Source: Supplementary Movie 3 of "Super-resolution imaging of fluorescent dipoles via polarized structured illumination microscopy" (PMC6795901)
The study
The authors develop pSIM, which uses the polarized laser light of a structured illumination microscope to measure the orientation of fluorescent dipoles together with a super-resolution image. They test it on DNA, fixed cells, tissue, live cells and purified proteins.

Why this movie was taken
It is the in vitro actin-sliding (motility) assay; there are no cells. Rabbit striated muscle actin filaments labelled with Alexa Fluor 488-phalloidin lie on a nitrocellulose surface coated with full-length smooth muscle myosin, in buffer with ATP and methylcellulose. It is a single panel on a black background. Brightness is fluorescence intensity; the pseudocolour (hue) gives the in-plane orientation of the dye dipoles, not different labels. No colour wheel, clock or scale bar is visible in the first and last frames. The file has 60 frames; the time between frames is not stated. The supplement gives a scale bar of 5 µm.

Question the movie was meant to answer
How do the position, shape and dipole-orientation colour of long and short actin filaments behave over time on the myosin-coated surface?

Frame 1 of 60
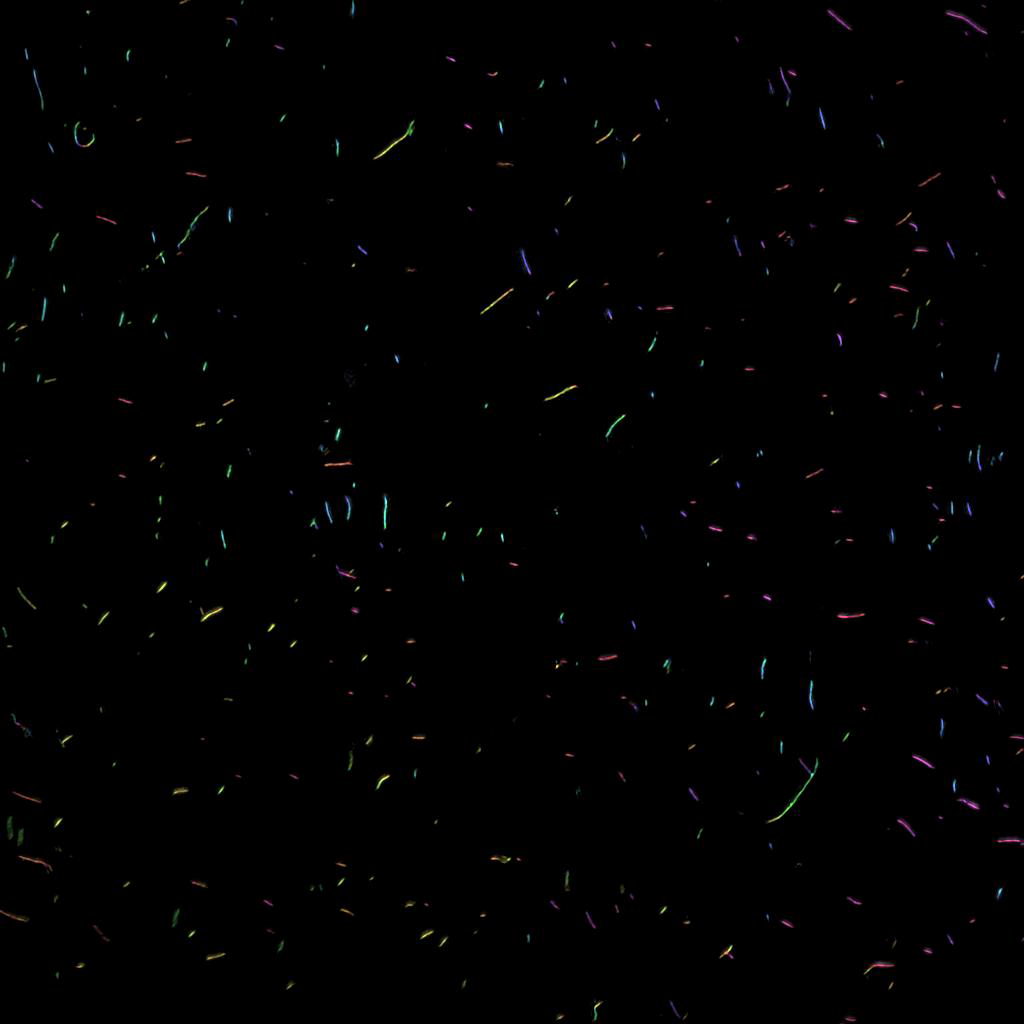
This is a motor system stripped to two proteins: actin filaments lying on a bed of smooth muscle myosin. Each myosin head binds actin, swings as it releases phosphate and ADP, and detaches when it takes up new ATP. Because the motors are fixed to nitrocellulose, their strokes should push the filament along its own axis, pointed end first. Methylcellulose limits sideways diffusion, keeping even filaments held by few heads close to the surface, and phalloidin prevents depolymerization, so later shortening would more likely mean breakage or loss from focus.

The filaments are mostly short rods, with a few long ones, and they point in all directions, as expected if they landed without alignment. Several are bent, and one is curled into an open ring, its two tips still apart, showing their flexibility. Dipole orientation follows the local filament axis: it is nearly uniform along straight rods but shifts along the long bent filament and around the ring. This fits phalloidin holding its dye at a fairly fixed angle to actin, though dipole orientation cannot reveal filament polarity.

The test is whether the dipole signal turns with each filament as it slides and bends. One frame cannot show which filaments are moving, or whether the myosin is active.

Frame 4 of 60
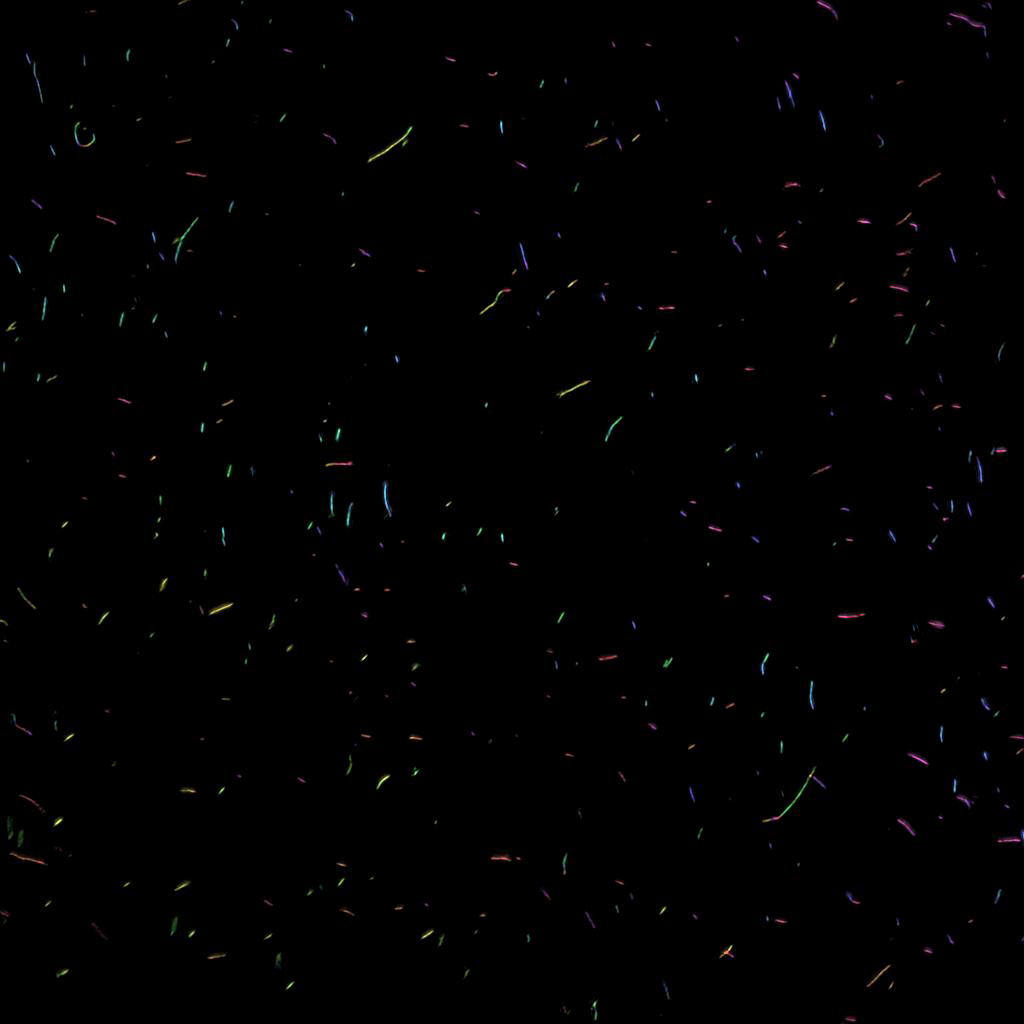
The myosin bed is active: its heads are now driving some actin filaments lengthwise, while about three in five barely move over these frames. A mid-length rod near the centre advances along its own axis without much turning. The signal from its rear half briefly breaks up, but the rod is whole again in this frame, so it probably moved during the exposures rather than broke. Two neighbouring upright filaments slide in opposite directions on the same surface, as expected if each filament's polarity, not flow, sets its direction.

Sliding also bends filaments. The long filament at left moves toward its lower end, where the tip turns onto a steeper path, and its dipole orientation changes only there. Another rod keeps one end fixed and kinks near the other, suggesting uneven or opposed forces. A bent filament below the upright pair does not slide: its upper end stays put while its longer arm swings down into line with the short one, probably because that arm is loose and the end is tethered.

The ring and many short rods barely move, perhaps held by inactive or unphosphorylated heads.

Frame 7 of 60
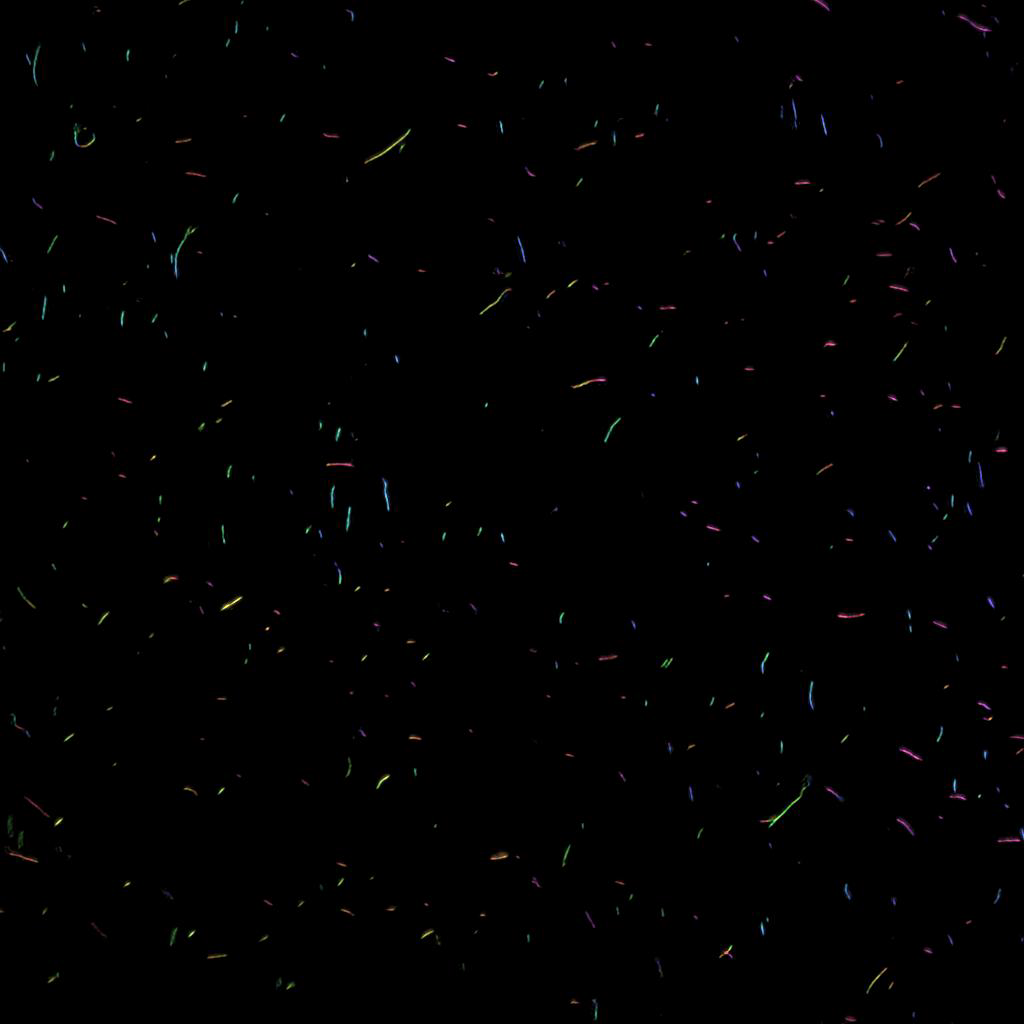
Filaments are now being steered by their leading ends. As the central rod slides forward, its tip turns onto a shallower path. The altered dipole orientation starts at the tip and extends back over the front half, while the rear keeps its original orientation. The body is therefore following the tip's path rather than rotating as a whole, probably because heads behind the tip hold it on course while the free tip fluctuates until it meets the next head. The long left filament also changes dipole orientation as it slides and curves, so the dye follows the local actin axis. A short rod slides the opposite way along it and nears its rear end, so the two pass without stopping each other.

A short filament at right behaves differently: it swings from steep to nearly level with little net travel, and its dipole orientation turns through an intermediate angle. It is probably pivoting on one or a few heads, too few to fix its direction.

The rod that had kinked straightens in part while its far end stays put, so the kink was reversible bending, not breakage. The ring is not wholly fixed: its longer arm shortens as the other lengthens at constant total length, so it probably creeps along its own curve. Many short rods remain held.

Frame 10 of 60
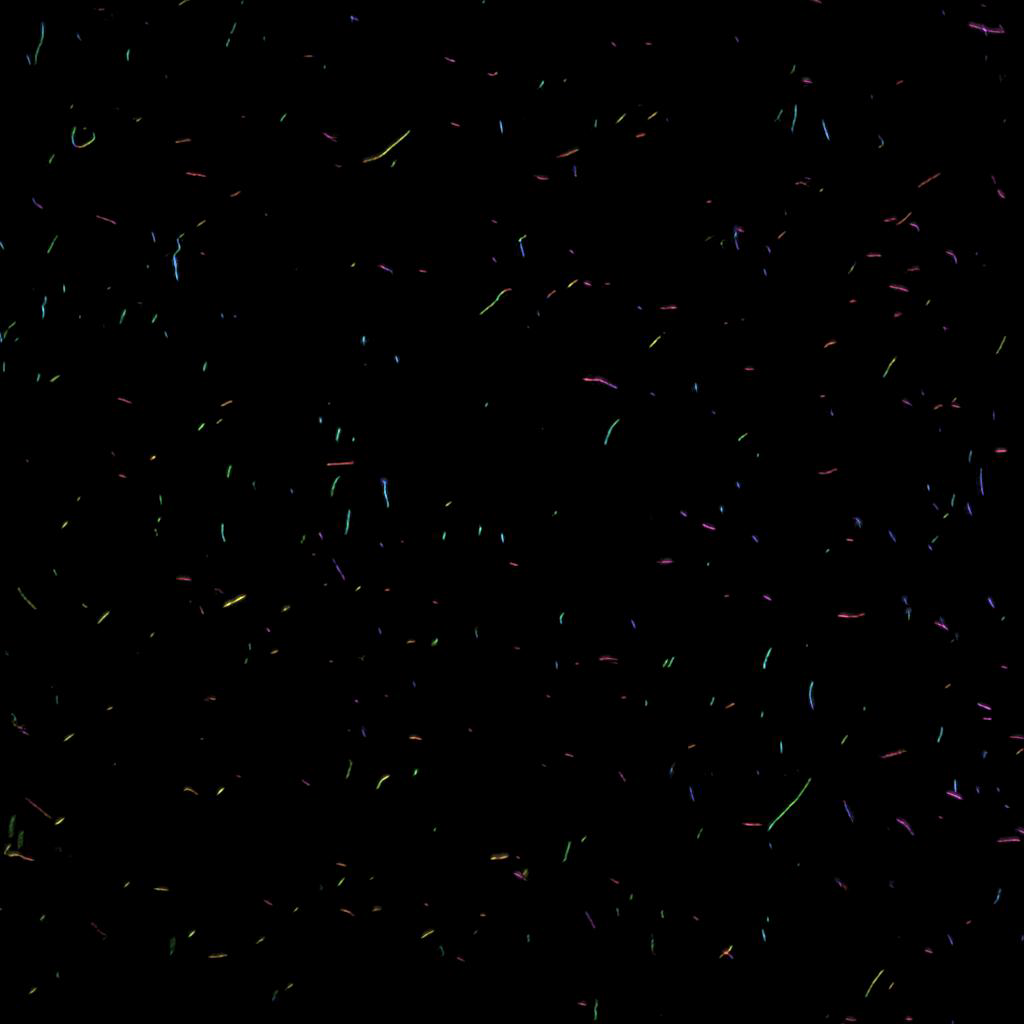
Myosin heads are now carrying actin along curved tracks, and the path-following suggested earlier is better supported. The central rod slides over its own former front: its rear lies where the tip was and has taken on that tip's dipole orientation, while the new tip dips further. The orientation seems set by position on the track, as expected if bound heads guide each segment through the same bend.

A rod at lower right swings within a frame to nearly level, then slides steadily. It was probably first loosely held, then caught by more heads. The straight long filament at upper left, in contrast, has almost stopped after its earlier slide, so one filament can switch between running and pausing. The left filament below it becomes wavy while its lower end barely advances, perhaps buckling as rear motors push against a held front; a short filament that has come up against its side may add to the kink.

Beside the lower end of the long diagonal filament at lower right, a short segment slides away. It could be a broken tip or a separate filament. Held rods keep their orientation, arguing against stage drift or rotation.

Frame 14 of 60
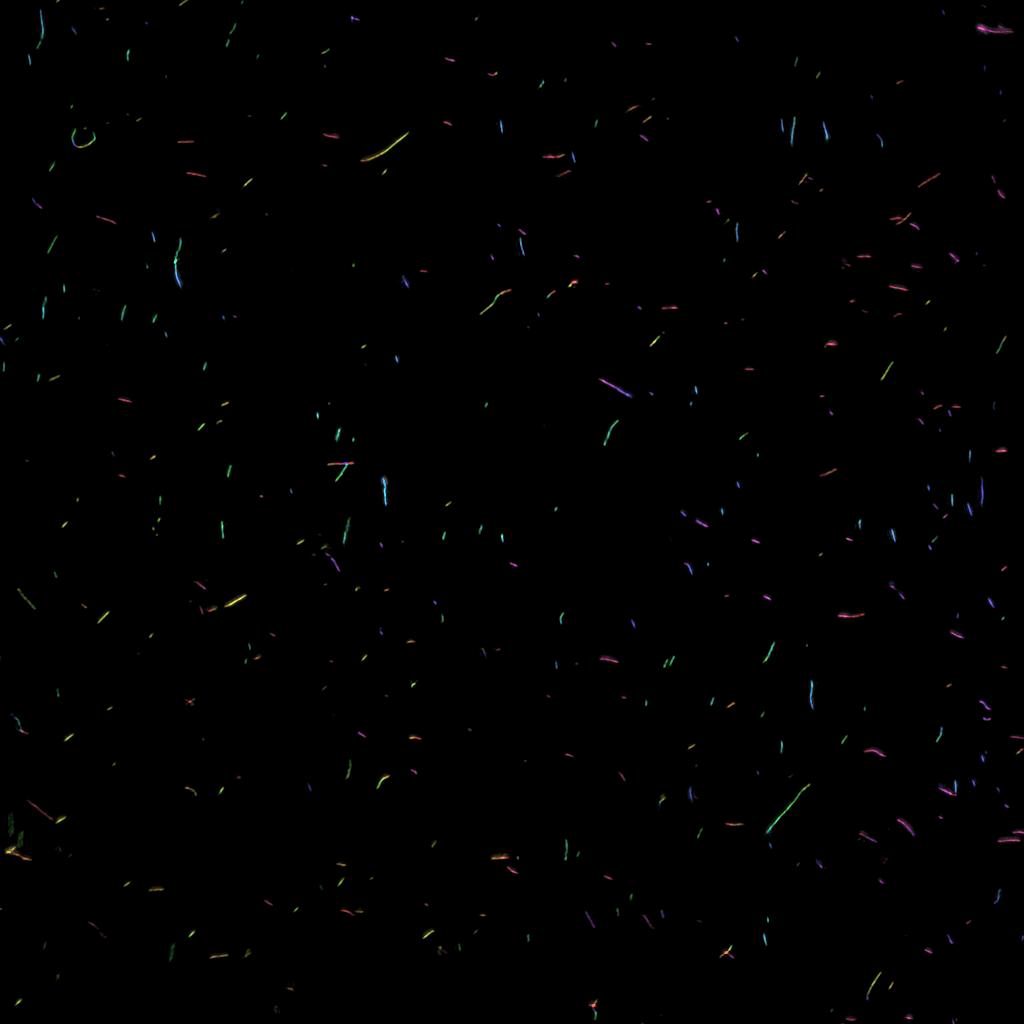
Myosin has now carried the whole central rod through the bend that its tip first made. The rear follows onto the steeper path, the rod straightens, and dipole orientation along it is now close to that of its former front. This completes the path-following seen earlier: the orientation belongs to the local actin axis and turns segment by segment.

The wavy filament at left straightens along its upper part as its lower end moves on. That supports reversible buckling against a held front, which has probably been released. The lower-right rod shows a possible start of the same process, slowing and arching after its steady slide, perhaps because front heads have begun to resist those behind.

A short filament below the central rod advances, then curves downward, while a neighbour creeps the other way. At mid-left, one filament slides up to a held rod that stays put. The ring stays in place, creeping only slightly along its own curve, so neighbouring filaments still differ greatly in how freely they move. The balance is shifting toward holding: about three filaments in four now barely move over a few frames, up from three in five at the start.

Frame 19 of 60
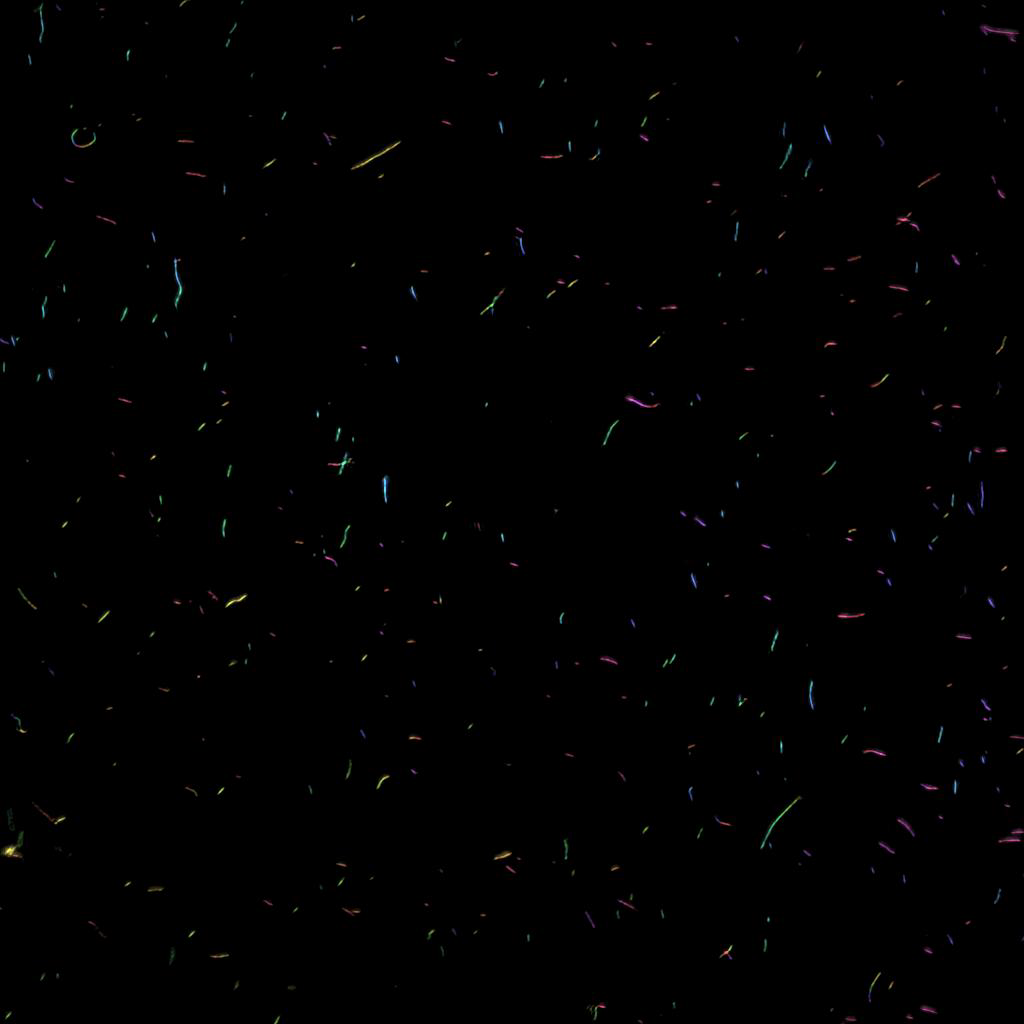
Myosin heads are now sending the central rod round a second bend, opposite in sense to the first: its tip has turned back toward level with its dipole orientation, while the rear still lies more steeply. Opposite turns by one rod argue against a fixed curvature and fit chance capture of a fluctuating tip by the next heads.

The left filament resumes its downward slide. Its upper part takes on the orientation its former front had, while its new tip swings the other way. The long lower-right diagonal filament also steepens at its front as it advances.

A rod right of centre wavers, then swings from shallow to steep with little travel, suggesting loose attachment. At mid-left, the filament that met a held rod now crosses it, so contact did not block sliding. A bent filament above centre kinks sharply, then appears as two crossing segments; it may have folded, broken or been overlapped. The arched lower-right rod remains stalled, and the ring stays held.

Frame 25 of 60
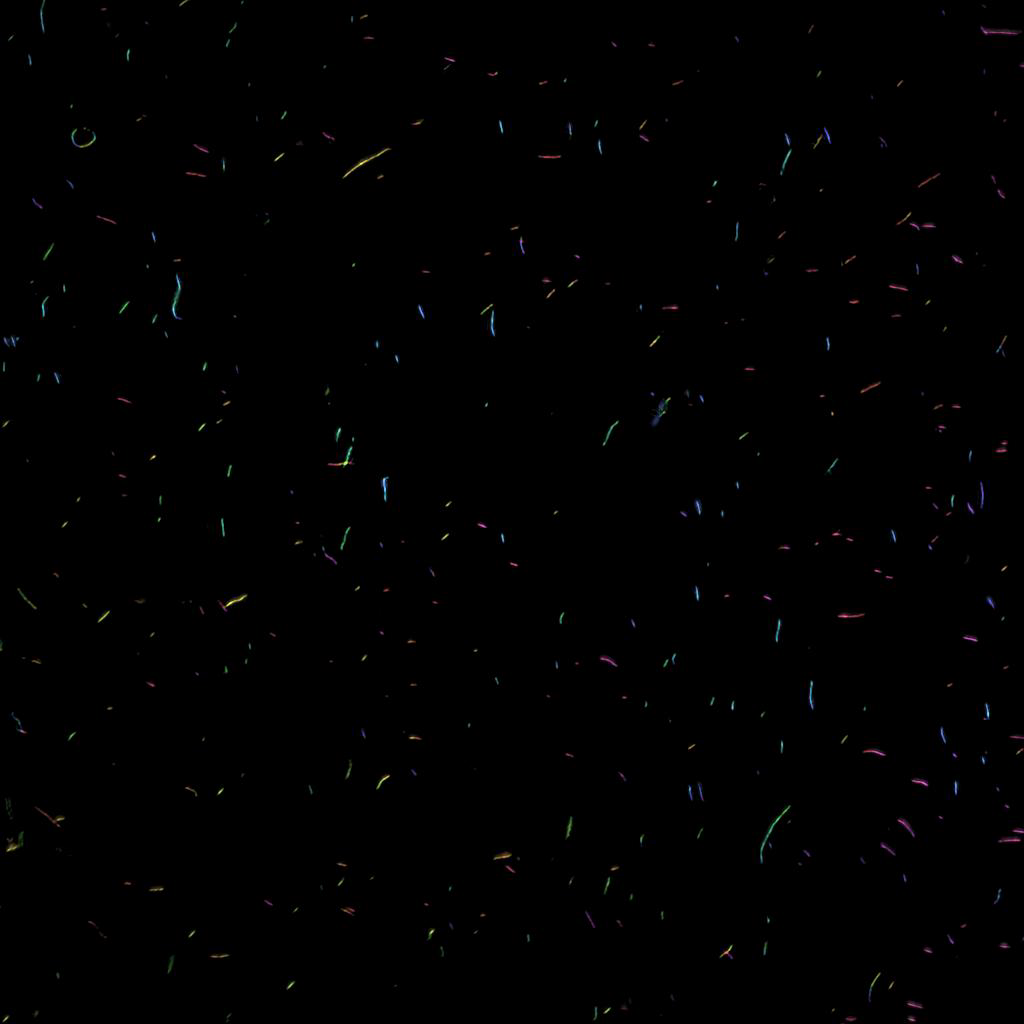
The central rod's front is now held while its rear keeps being driven, so its second bend tightens until guidance fails. The tip curls up and stops, and the rear closes in behind it, folding the rod into a hook with distinct dipole orientations on its two arms. The rear then swings toward the stalled tip and becomes dim and smeared, probably because it has lost its heads and is moving during the exposures. Breakage cannot be excluded.

The left filament still glides smoothly: its band of altered dipole orientation stays near the same place while actin passes through, again marking a bend in the track. The long filament at upper left has also resumed sliding along its axis, so its earlier pause was reversible. At mid-left, the crossing filament has nearly cleared the held rod.

Above centre, one of the crossing segments slides down and steepens, while the other stays. They now meet only near their ends, favouring breakage, though a sharp hinge remains possible. The ring and the arched rod remain held.

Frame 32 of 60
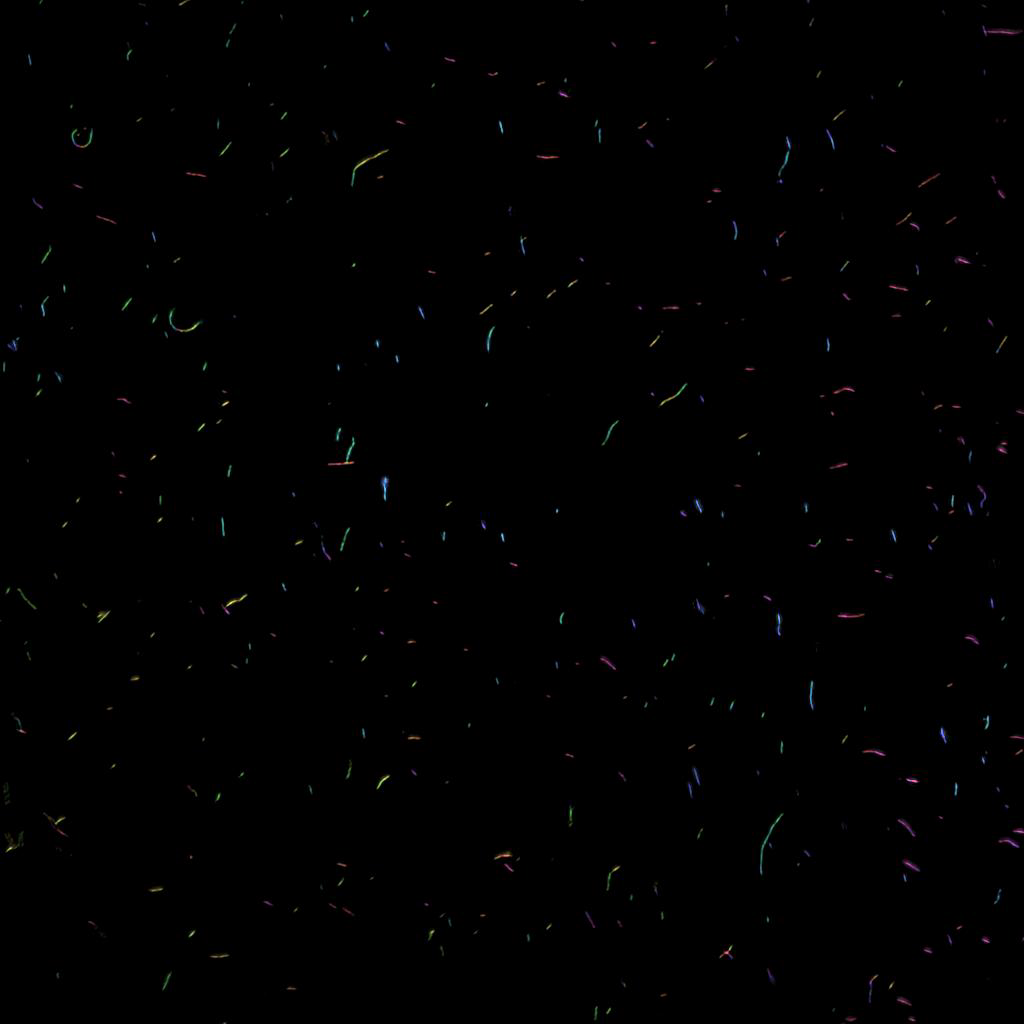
Myosin has recaptured the central rod and is driving it on, so the smeared stage in the last note was partial detachment, not breakage. The rod reappears whole as a smooth hook, its stalled tip releases, and the body is drawn through the bend until the nearly straight rod points up and to the right. Its dipole orientation turns along with it.

The left filament's front keeps turning, bending its body into a U with graded dipole orientation. This makes it plausible that the held ring formed similarly. The long filament above it turns more abruptly: its front fifth swings steeply down, showing in both positions in one frame, and the rest then feeds slowly through the new elbow at constant total length. The free tip probably pivoted about the last bound head before the next heads caught it.

Above centre, the lower segment slides clear of its stationary partner. This rules out a hinge, and the two pieces together are about as long as the original rod, supporting breakage, though two overlapping filaments remain possible. Right of centre, the loosely held rod swings back to shallow within a couple of frames, while near the right edge a straight filament becomes wavy, perhaps buckling against a held front.

